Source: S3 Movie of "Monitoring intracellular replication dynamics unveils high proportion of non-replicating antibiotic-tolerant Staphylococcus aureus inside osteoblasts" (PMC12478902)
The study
The authors infect MG-63 cells, a human osteoblastic line derived from an osteosarcoma, with S. aureus and follow single infected cells by automated confocal microscopy. They track what the intracellular bacteria do over time, in different strains and with or without antibiotics.

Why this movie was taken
It is part of the basic description of infection with the reference strain SH1000, without rifampicin or ciprofloxacin, and is an example of one host cell. The host cell is labelled with CellTracker Red (red). The bacteria express GFP constitutively (green; its area is used as a measure of bacterial population size) and were stained before infection with eFluor-450 (blue), a dye that is not renewed and is halved at each bacterial division. Bacteria and cells were incubated together for 2 h (8 bacteria per cell), then lysostaphin was added and kept in the medium to kill extracellular bacteria; this is time zero. One frame per hour, 1 to 24 h post-infection (hpi, printed). Scale bar 10 µm.

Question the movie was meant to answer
Do the bacteria inside this cell multiply or not over 24 h, when, and what happens to the host cell?

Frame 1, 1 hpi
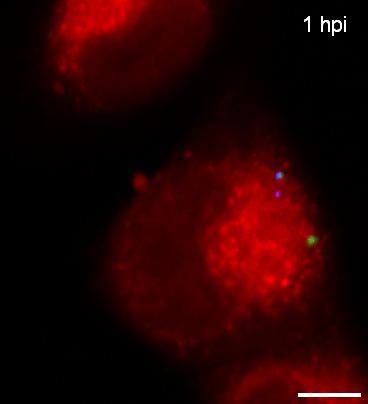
An MG-63 osteoblastic cell has become host to a handful of *S. aureus*, and the open question is whether this intracellular niche lets them grow. In other work, staphylococcal fibronectin-binding proteins bridge to host α5β1 integrin, and the cell takes the cocci up into endosomes that mature toward acidic, degradative compartments. There the bacteria may be killed, persist without dividing, replicate, or escape into the cytosol. Lysostaphin cuts the pentaglycine bridges of the staphylococcal wall, so the survivors should mostly be internal. The barrier is not perfect: in other work plain lysostaphin also killed some *S. aureus* inside cell lines including MG-63 [PMC7157818], so it may press on the internal bacteria too.

At 1 hpi the load is minimal: three foci, each about 1–2 µm or less, the size of one or a few cocci, lie in the organelle-rich cytoplasm toward the cell margin. They already differ. One carries both eFluor-450 and GFP. One near the cell edge is GFP-rich with only traces of eFluor. The third has eFluor with barely detectable GFP, possibly a dead or damaged bacterium. The eFluor appears here only as present or absent, so it cannot be used to count divisions. The host looks intact and retains CellTracker, with only a small bleb-like body at its margin. No membrane marker shows whether the bacteria sit in vacuoles.

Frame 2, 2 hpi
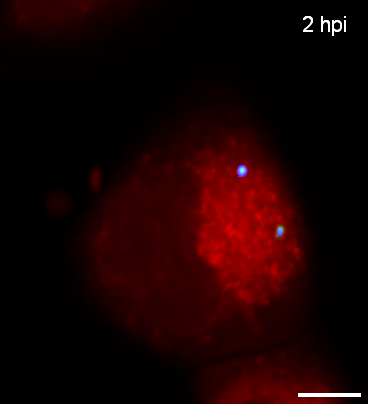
The bacteria show no sign of multiplying between 1 and 2 hpi. Two compact foci remain, each about the size of one or a few cocci, and both carry GFP and clear eFluor-450; total GFP in the peripheral focus is unchanged. Because the dye cannot be renewed, the larger eFluor patch now seen in both foci must come from a change of focus or detection, not from the bacteria. The sparse dye in the peripheral, GFP-rich focus at 1 hpi was therefore no sign of earlier divisions.

The small eFluor-only focus is no longer visible. It may have been degraded, left the focal plane or joined its neighbour, and one hourly step cannot separate these.

Both visible foci keep roughly their places in the organelle-rich cytoplasm as the cell shifts in the field, which suggests they are held inside it, probably in vacuoles. The host keeps its CellTracker and its nuclear outline. Two small labelled bodies lie just outside its margin, possibly shed blebs, but nothing suggests that the cell is dying.

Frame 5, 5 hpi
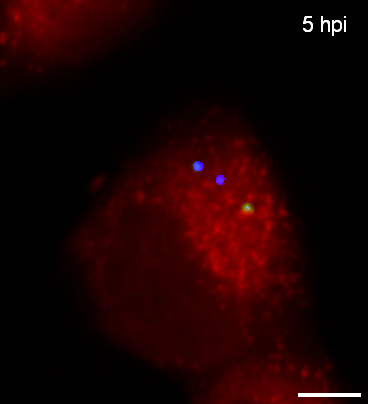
The bacteria inside this cell show no clear expansion by 5 hpi. The focus nearer the nucleus has bright GFP at 3 hpi, loses most of it by 4 hpi while retaining eFluor-450, then regains part of it at 5 hpi. A partial return within an hour points to movement through the focal plane more than to lasting acid quenching, damage or death.

The once-peripheral focus stays GFP-positive and already shows about three lobes at 3 hpi, which turn and vary at 4 and 5 hpi. It is probably a small group of cocci, taken up together or formed by an early division, tumbling in one compartment. Its total GFP fluctuates around the 1–2 hpi level without a trend. Its dye patch vanishes at 3 hpi and returns, so dye loss cannot be read as division.

The eFluor-only body is visible again from 3 hpi, with barely detectable GFP, so it was probably hidden at 2 hpi, not degraded.

*S. aureus* is non-motile, so the foci's several-micrometre shifts inward probably reflect host vesicle transport. The host's granular cytoplasm spreads out around the nucleus, but the cell keeps its label and looks viable.

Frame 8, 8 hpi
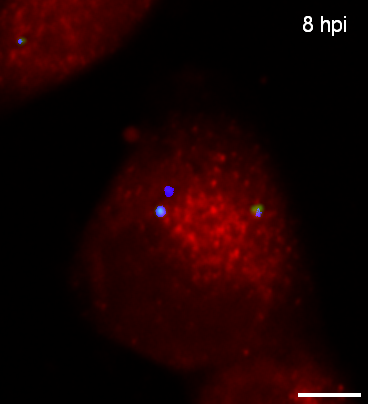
The bacteria remain few and compact through 8 hpi, so this cell still shows no net bacterial growth. Fast-growing *S. aureus* in rich broth could double about six times in three hours, yet each of the three foci still spans roughly 2 µm or less.

One focus dims almost to nothing in both eFluor-450 and GFP at 7 hpi, then returns at 8 hpi with bright GFP. That rapid recovery points to a dip out of focus, and supports the same reading of its GFP dip at 4 hpi. The GFP-rich focus changes its lobed outline and dye patch, but neither its size nor its total GFP rises steadily; a slow division remains possible. The third retains dye with only weak GFP, which could be a damaged or inactive bacterium.

The first and third foci travel several micrometres toward the nuclear region, probably carried in host vesicles along microtubules. The host retains CellTracker and its overall form, and a neighbouring cell also carries a single focus.

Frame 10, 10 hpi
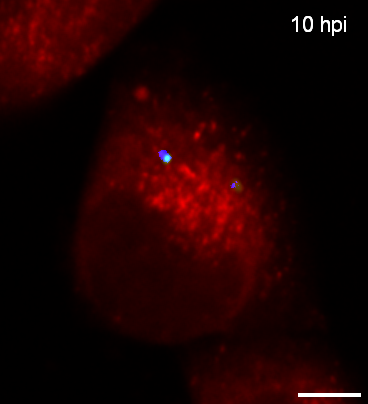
The host is bringing two separate bacterial foci together, and there is still no sign of bacterial multiplication. The focus with both GFP and eFluor-450 and the GFP-poor, dye-positive one close from about 3.5 µm apart at 8 hpi to roughly 2 µm at 9 hpi, and touch at 10 hpi. This pair could pass for a dividing coccus, but its members arrived separately and only one has clear GFP. Probably their vesicles were carried into the same organelle-rich region beside the nucleus. They may have docked or fused, but without a membrane marker they could also just overlap at different depths.

The GFP-positive partner keeps both signals, consistent with an intact bacterium that is not expanding. The other, GFP-rich focus shows a clear eFluor-450 patch at 9 hpi, then fades in both signals at 10 hpi, most simply by moving out of focus. That return of dye again argues against reading its earlier dye loss as division.

The host retains CellTracker and a clear nuclear outline, with no sign of lysis.

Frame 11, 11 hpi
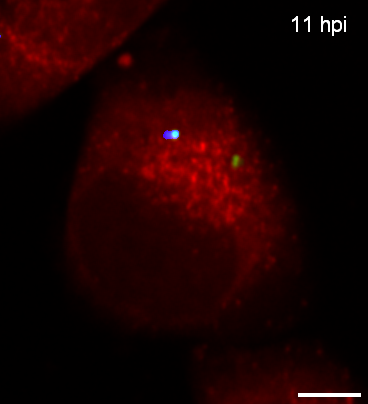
The bacteria are still not multiplying at 11 hpi. The GFP-rich focus returns to view as two adjoining lobes with a dim shoulder, which fits another view of the three-lobed group seen since 3 hpi better than a new division: its size and total GFP are no greater than at 1 hpi. Its eFluor-450 has fallen out of view although GFP is back. A single division only halves the dye, but that could push an already marginal signal below the display cutoff, so a slow division is possible. The same dye has disappeared and returned before, so growth is not established.

The GFP-poor, dye-positive body and its GFP-positive partner stay in contact as the pair turns by roughly 45° and shifts with the host. That favours physical attachment or a shared vesicle over chance overlap. Both retain detectable eFluor, and neither has expanded.

The host keeps its CellTracker, granular cytoplasm and nuclear outline.

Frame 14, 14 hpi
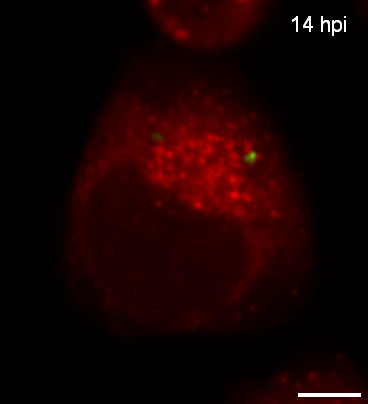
The two bacterial bodies that had been travelling together separate, and there is still no net multiplication by 14 hpi. The pair stays in contact and turns again at 12 hpi, but by 13 hpi two small eFluor-450 remnants lie about 4 µm apart, only one with faint GFP. This corrects my view that they were firmly attached or shared a vesicle: probably two vesicles had docked briefly, then been pulled apart by host transport.

Their dye falls from clear to undetectable within two hours. Division is an unlikely cause, since it should leave GFP-positive daughters, whereas one dim GFP spot remains. Loss of focus is likeliest because GFP fades too, though bacterial degradation is possible.

The GFP-rich focus is compact at 12 hpi and lobed again at 13 and 14 hpi, still about 2 µm across. These are probably changing views of the same small group of cocci: its total GFP at 14 hpi lies within the range of the first hours, so there is no sustained growth. No dye has returned to it since 11 hpi. The host keeps its CellTracker and nuclear outline.

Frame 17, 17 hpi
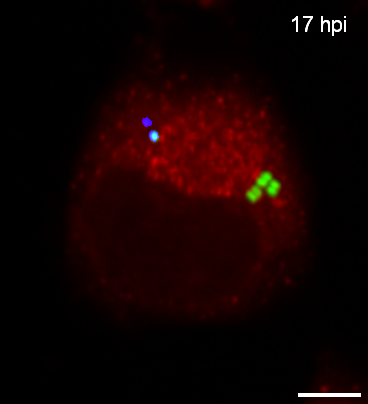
The GFP-rich bacterial focus has begun to multiply. At 15 hpi it is still a compact, lobed body about 2 µm across, but its GFP is already about 1.7 times that at 14 hpi and above any earlier hour. It opens into two bright bodies about 2.4 µm apart at 16 hpi, each one coccus or a tight group, and by 17 hpi forms three brighter, notched pairs spanning about 5 µm. That is roughly six cocci, so growth probably took off between 14 and 15 hpi and was unmistakable by 17 hpi. GFP area triples in the last hour, which means doubling well under an hour unless some cells were hidden at 16 hpi. Its undetectable eFluor-450 fits dilution by division. A relieved vacuole or escape into the cytosol might have triggered regrowth, but no membrane marker tests this.

In the same host, the other two bodies again show clear eFluor-450 about 2.5 µm apart, so their earlier fading was focal, not degradation, and their separation was temporary. One has clear GFP, consistent with an intact, non-dividing bacterium; the other remains dye-positive and GFP-poor.

The host stays intact, with slightly dimmer CellTracker granules but a clear nuclear outline.

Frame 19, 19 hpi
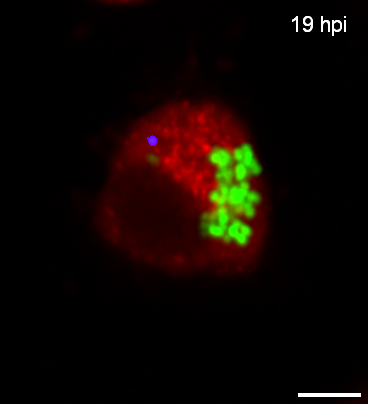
The growing *S. aureus* lineage keeps multiplying, and its host now contracts. The cocci form notched clusters by 18 hpi and a crowded mass about 16 µm long by 19 hpi; their GFP area grows about 2.6-fold each hour, a doubling time near 45 min. Overlap and GFP saturation make this an estimate. The absence of detectable eFluor-450 fits continued dilution. CellTracker is excluded where the cocci lie but persists between the clusters, so the irregular, spreading mass does not fill one tight vacuole. That probably favours cytosolic growth, though several vacuoles remain possible.

The host changes little through 18 hpi, then shrinks from about 38 to 28 µm across within an hour, losing nearly half its outline area, with a smaller nuclear outline and brighter, condensed CellTracker. This is probably retraction under bacterial stress or toxins, perhaps early death. In HeLa cells, cytosolic *S. aureus* triggers a similar contraction through the protease staphopain A [PMC8443034], but nothing here reports it. The persisting nuclear outline argues against mitotic rounding, and retained dye against gross lysis.

The other two bodies do not expand: one stays dye-positive and GFP-poor, while its GFP-positive partner fades in both signals, probably moving out of focus as the host deforms.

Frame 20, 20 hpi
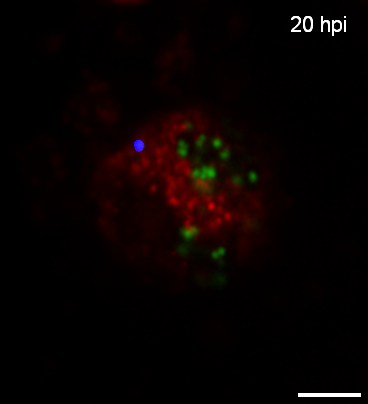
The host is probably dying and losing membrane integrity, and the expansion of visible bacteria has reversed. Within an hour, its diffuse CellTracker drops sharply, leaving mostly bright granules; total label in the cell area falls by more than half. Its margin becomes indistinct, and faint labelled fragments and rounded bodies lie outside, so the contraction at 19 hpi now looks like early death. Without a permeability dye, I cannot distinguish lytic death from late apoptosis.

The dense *S. aureus* mass breaks up into dimmer single cocci, pairs and one short cluster, scattered over about 25 µm, with GFP area down by more than 80%. Dispersal fits loss of cytoplasmic confinement. The GFP loss probably means that lysostaphin has entered through the leaky membrane and is lysing the bacteria, so it need not reflect host killing. In other work, staphylococci lysed by lysostaphin inside MG-63 cells rapidly release their GFP [PMC7157818]. Part of the loss could be bacteria moving out of focus as the cell collapses.

The GFP-poor body keeps detectable eFluor-450 and has not expanded, while its faint GFP-positive partner is no longer visible.

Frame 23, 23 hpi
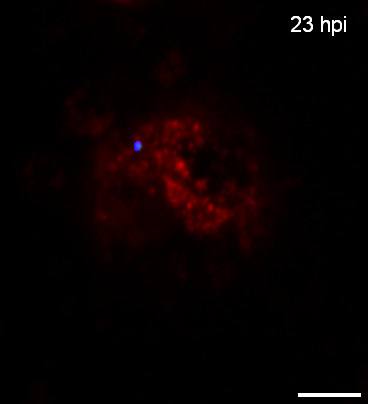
The host is now a dead, static remnant, and the *S. aureus* population that overgrew it has vanished. All the scattered GFP-positive cocci are gone by 21 hpi and none returns by 23 hpi. Many CellTracker granules keep their places from 20 hpi onward, so a focal shift is now an unlikely explanation. The cocci probably lost wall integrity once lysostaphin reached them through the ruptured host membrane, releasing GFP that diffused away. Some could have drifted off, but simultaneous loss, even of cocci lodged among the granules, favours lysis. A CellTracker-poor gap remains where many had sat.

The granules barely move for three hours, consistent with an end to vesicle transport.

One body keeps eFluor-450, now with weak GFP. It has held its place among the granules since 20 hpi, and it lies where the host's collapse should have carried the dye-positive, GFP-poor body, so it is probably that one and its GFP is low but not absent. It may be a non-growing bacterium still shielded by a vacuole, or a dead one, since retained dye does not prove viability.

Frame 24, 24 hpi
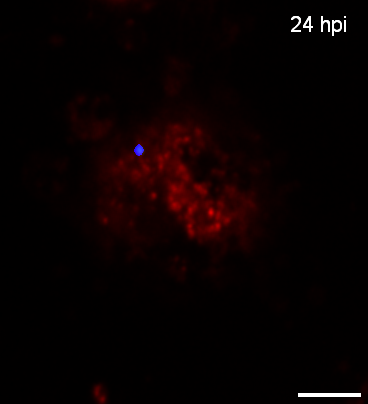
The dead host does not change further by 24 hpi, and no *S. aureus* regrows in it: no GFP-positive population reappears, as expected if lysostaphin now reaches whatever the host membrane once shielded. The CellTracker granules and the one eFluor-450 body shift together by less than 1 µm, so the body is still lodged in the remnant, and the movement is passive drift, not vesicle transport.

That body stays about 1.5–2 µm across, with clear eFluor and only weak GFP. It has not expanded in 24 h, but whether it is a dormant survivor or a dead coccus cannot be told here; regrowth after lysostaphin removal would test that.

Overall, bacteria in one cell had different fates. One lineage stayed small for about 14 h, then multiplied within roughly five hours before its host contracted and apparently ruptured, while its neighbours never expanded. The timing suggests that this growth killed the host, but one cell cannot prove it.

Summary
*S. aureus* taken up by this MG-63 osteoblastic cell took divergent paths while lysostaphin guarded the medium. From 1 to about 14 hpi, three bodies persisted as foci of about 2 µm or less. Two usually showed eFluor-450, one with clear GFP and one with barely detectable GFP, and moved together and apart, probably carried in host vesicles. The third, GFP-rich with a variable dye patch, looked like a small group of about three lobes from 3 hpi, and its total GFP showed no upward trend. Focal changes repeatedly mimicked loss of dye or GFP.

The GFP-rich focus brightened at 15 hpi, opened into two bodies at 16 hpi, and became about six cocci by 17 hpi and a mass about 16 µm long by 19 hpi, without detectable dye. From 17 to 19 hpi its area grew about 2.6-fold per hour, a doubling time near 45 min. The other two did not expand. The host contracted at 19 hpi, from about 38 to 28 µm across, and lost most diffuse CellTracker at 20 hpi, consistent with death and membrane rupture. The cocci scattered and dimmed, then vanished by 21 hpi, probably lysed by entering lysostaphin. A granular remnant with one eFluor-positive body remained at 24 hpi.

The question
Yes, some bacteria multiply, but only one of the three initial foci does, and late. The movie answers this clearly for net growth: the 1, 8 and 14 hpi frames show few compact foci, GFP first rises above its earlier range at 15 hpi, and expansion is obvious from 16 to 19 hpi. A slow division before 14 hpi cannot be excluded, because the dye is shown only as present or absent and came and went from hour to hour. The host contracts at 19 hpi, appears ruptured at 20 hpi and is a remnant at 24 hpi. Whether bacterial growth killed it is answered only partly. In the study's companion movies, two cells with non-replicating or slowly replicating SH1000 stay intact to 25 hpi, whereas a cell filled by fast-growing HG001 collapses and its bacteria scatter, dim and vanish in the same order. The sequence therefore fits, but a few example cells cannot show cause. Nor does this movie show whether the remaining body is alive.

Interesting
1. Bacteria in one cytoplasm had different fates, so the state of the whole host cell cannot alone explain growth. Different compartments or bacterial states might, and so might uneven exposure to lysostaphin, which in other work reaches some intracellular *S. aureus* [PMC7157818]. I am confident in the divergence, but not in its cause. Live LAMP1, pH and galectin-3 reporters, with z-stacks, could show whether vacuole damage or cytosolic escape precedes the growth after 14 hpi.

2. The host contracted about an hour before apparent rupture, when bacterial load was high. This could reflect toxin injury or a regulated death programme. In HeLa cells, the protease staphopain A drives contraction and apoptosis-like death once bacteria reach the cytosol [PMC8443034]. The order is clear here; the mechanism is unknown. Propidium iodide, a caspase-3 reporter and minute-scale imaging, with *scpA*, *hla*, *agr* or PSM mutants, would separate these.

3. One eFluor-positive body with weak GFP outlasted both rupture and the growing population. It might be a dormant bacterium protected by a residual vacuole, or a dead coccus. Retained dye is clear; survival is uncertain. Removing lysostaphin and adding fresh medium would test regrowth, and a viability stain would help.

